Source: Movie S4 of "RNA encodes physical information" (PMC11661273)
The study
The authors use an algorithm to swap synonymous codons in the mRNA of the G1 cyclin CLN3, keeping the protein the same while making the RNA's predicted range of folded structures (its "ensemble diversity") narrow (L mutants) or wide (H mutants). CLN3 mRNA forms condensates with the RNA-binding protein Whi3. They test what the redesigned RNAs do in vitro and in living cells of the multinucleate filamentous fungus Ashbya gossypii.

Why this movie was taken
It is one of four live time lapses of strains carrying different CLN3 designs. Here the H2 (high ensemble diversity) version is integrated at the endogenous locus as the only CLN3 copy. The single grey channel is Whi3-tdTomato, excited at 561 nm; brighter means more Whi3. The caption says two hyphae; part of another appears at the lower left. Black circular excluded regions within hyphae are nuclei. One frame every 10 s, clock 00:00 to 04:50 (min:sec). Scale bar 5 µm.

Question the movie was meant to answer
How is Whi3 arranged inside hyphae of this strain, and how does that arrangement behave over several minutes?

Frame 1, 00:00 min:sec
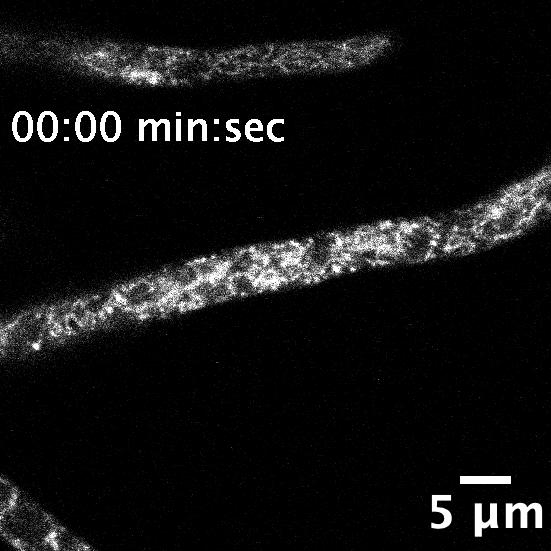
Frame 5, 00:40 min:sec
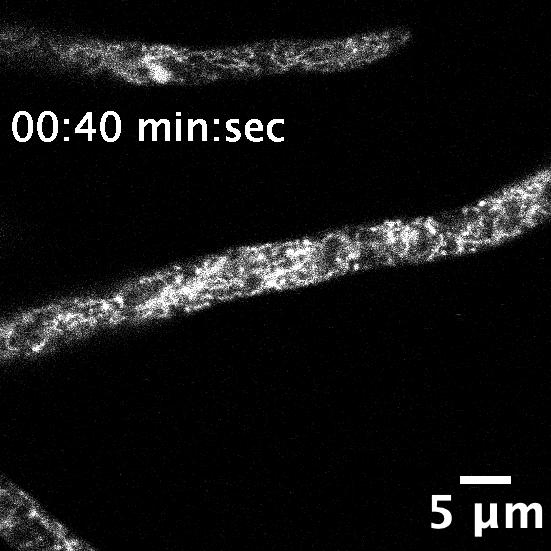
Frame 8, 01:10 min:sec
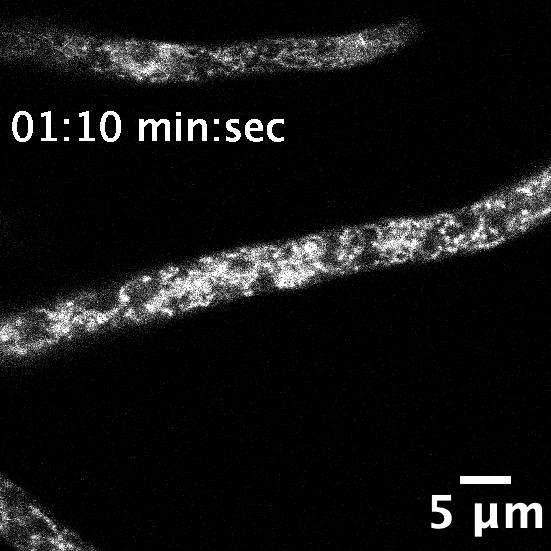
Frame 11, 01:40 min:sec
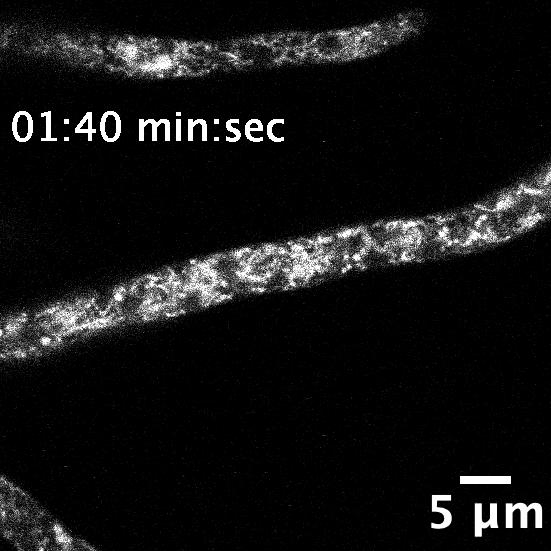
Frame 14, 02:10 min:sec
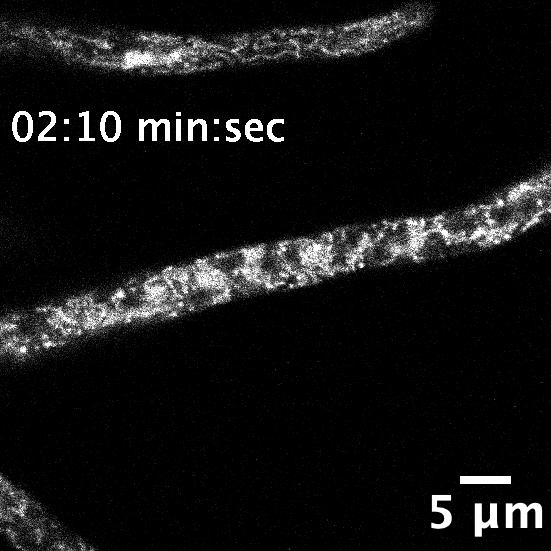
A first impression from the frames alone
One cortical Whi3 depot stays at a fixed site, cycling between compact and spread forms, while the apex grows away. Frames: the hypha has one dominant Whi3-rich patch. It is compact at 00:00-00:40, diffuse at 00:50-01:10, cup-shaped at 01:20, dense again from 01:30, drawn out along the edge at 02:50-03:50, and compact at 04:10-04:50. It keeps returning to the same side and nearly the same axial place. Established knowledge: Ashbya Whi3 also binds polarity transcripts (SPA2, BNI1), which cluster at tips and branch sites. Inference: the patch could mark an incipient branch or septin site, or a local ER stack, rather than a CLN3 assembly. The notes consider a cortical site but not polarity RNAs. Repeated recovery suggests a fixed scaffold recruiting mobile Whi3, but passage through one focal plane could imitate the cycle.

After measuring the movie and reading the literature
Whi3 patch reshapes; no edge cycle shown
In one fungal thread, a bright clump of an RNA-binding protein keeps roughly its average position for five minutes, but it leaves the cell edge, sheds material toward the tip and reshapes, so a fixed edge depot that repeatedly empties and refills is not shown.

What could not be tested comes first. One plane and one channel cannot say whether Whi3 in the patch turns over, whether the dark ovals are nuclei, or whether a branch, septin or polarity-RNA site lies there. The evidence is one patch in one hypha.

In the H2 strain, a bright Whi3 patch is present in 30 of 30 frames of the upper hypha. The first reader was right that its average position holds: its slope is not distinguishable from zero, while network ahead moves tip-ward at about 1.0-1.5 µm/min.

The words cortical and cycling are not borne out. The patch hugs the lower edge only in the first four or so frames; in frames 6-10 its centre is at mid-width and it curls round a dark oval, after which it lies somewhat below the midline. Its brightness makes one broad hump with dips and no periodic return. Five minutes cannot exclude a slower cycle.

How does it hold position? My first answer, carriage by flow and replacement from behind, was too strong: that tracker favoured forward motion. With symmetric windows, the forward streak traces back to the early patch in 8 of 8 settings, but tracing forward follows it in only 3 of 8, with the others moving back or staying. The second streak fails reversal in 4 of 8. The late forward drift is firmer: 8 of 8 forward, 6 of 8 reversed. The early patch thus appears to split. A reshaping network in flow is my preferred account at about 0.5; a retained core is 0.25 and a focus effect 0.15. The hypha does shift and come into focus. The hole-proximity test failed its control.

In the other movies, slow bodies (under 0.3 µm/min) are 5 of 116 in L1, 1 of 18 in L2 and 4 of 7 in H1, and 0 of 8 in this movie. So H1 fits the paper's "relatively static", while these two H2 hyphae fit less well; that is one movie each. None of the three other movies shows an emptying and refilling depot by eye.

The paper mentions occasional larger puncta in H strains and shows an L1 condensate reshaping around a nucleus. Fig. S14 shows scattered CLN3 spots in a fixed H2 hypha, without Whi3. What remains is small: one H2 domain that reshapes without net drift in moving network. Volume imaging with a nuclear marker, plus photobleaching or photoconversion, would separate retention from replacement.

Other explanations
1. Retained core, held by a local obstacle, ER clump or the wide stretch of hypha (4.6 µm against 3.3 µm ahead) with Whi3 exchanging: about 0.25. For: no net drift against flow; rearward or static track in 5 of 8. Against: late forward drift, departure from the edge. Needs photobleaching or photoconversion; not possible here.
2. Focus or tilt as the main cause: about 0.15. For: rising focus and 17 px sideways shift. Against: patch-to-hypha ratio rises 1.22 to 1.60 then falls to about 1.2 while the reference mostly rises. Needs a z-stack.
3. Branch, septin or polarity-RNA site: about 0.05. No outgrowth in 5 min, which is weak evidence. One lateral bump in H1 is 2.1-2.8 x hyphal median, that movie's spot 2.7-3.0 (frame 3 spot missed by the peak finder): little difference, so not decisive. No septin, SPA2 or BNI1 label.
4. Organelle autofluorescence or tag aggregate: about 0.05, untestable in one channel.

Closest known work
Nearest: PMC11661273 (opened), same movie. Same: larger puncta in H strains; a condensate reshaping round a nucleus, shown in L1. Left as new: one H2 patch measured over time, reshaping with no net drift while network ahead flows.
PMC10667521 (opened, passages): Whi3-CLN3 and Whi3-BNI1/SPA2 condensates are distinct; no such live patch in passages read.
PMC13537349 (opened, passages): Whi3 binding-site mutants in Ashbya; no such live patch in passages read.
PMC6775453 (opened, passages): oomycete nuclei dragged by bulk flow while some hold position or move against it; a parallel for retention in flow, different cargo and organism.
PMC12069525 (abstract only): tip-ward streaming in Trichoderma.
The paper's ER reference (27) did not appear in my searches and was not opened.

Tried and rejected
Claim of full replacement from behind, in my first draft: narrowed, because the tracker was biased forward and symmetric or reversed tracking agrees only partly.
First untuned tracker jumped between streaks (-0.94 µm/min); discarded.
Dark-hole proximity: failed its control, median 0.37 µm against shifted-patch null 0.0.
Outline slide: -1 to 13 px against early frames, +0.21 px/frame overall, noisy and non-monotonic; some axial slide cannot be excluded.
Local cross-correlation at the patch is noisy (1.28 ± 0.63 px/frame), with lag-2 values to the search limit around frames 13-15, so the backward step is not firmly measured as motion.
Apex growth: about 49 px of tip path in 2 min (about 140 µm/h), far above the Fig. 3H range for H2; sideways shift and focus contaminate it; no rate claimed.
Patch density across movies: display contrast differs; not used.

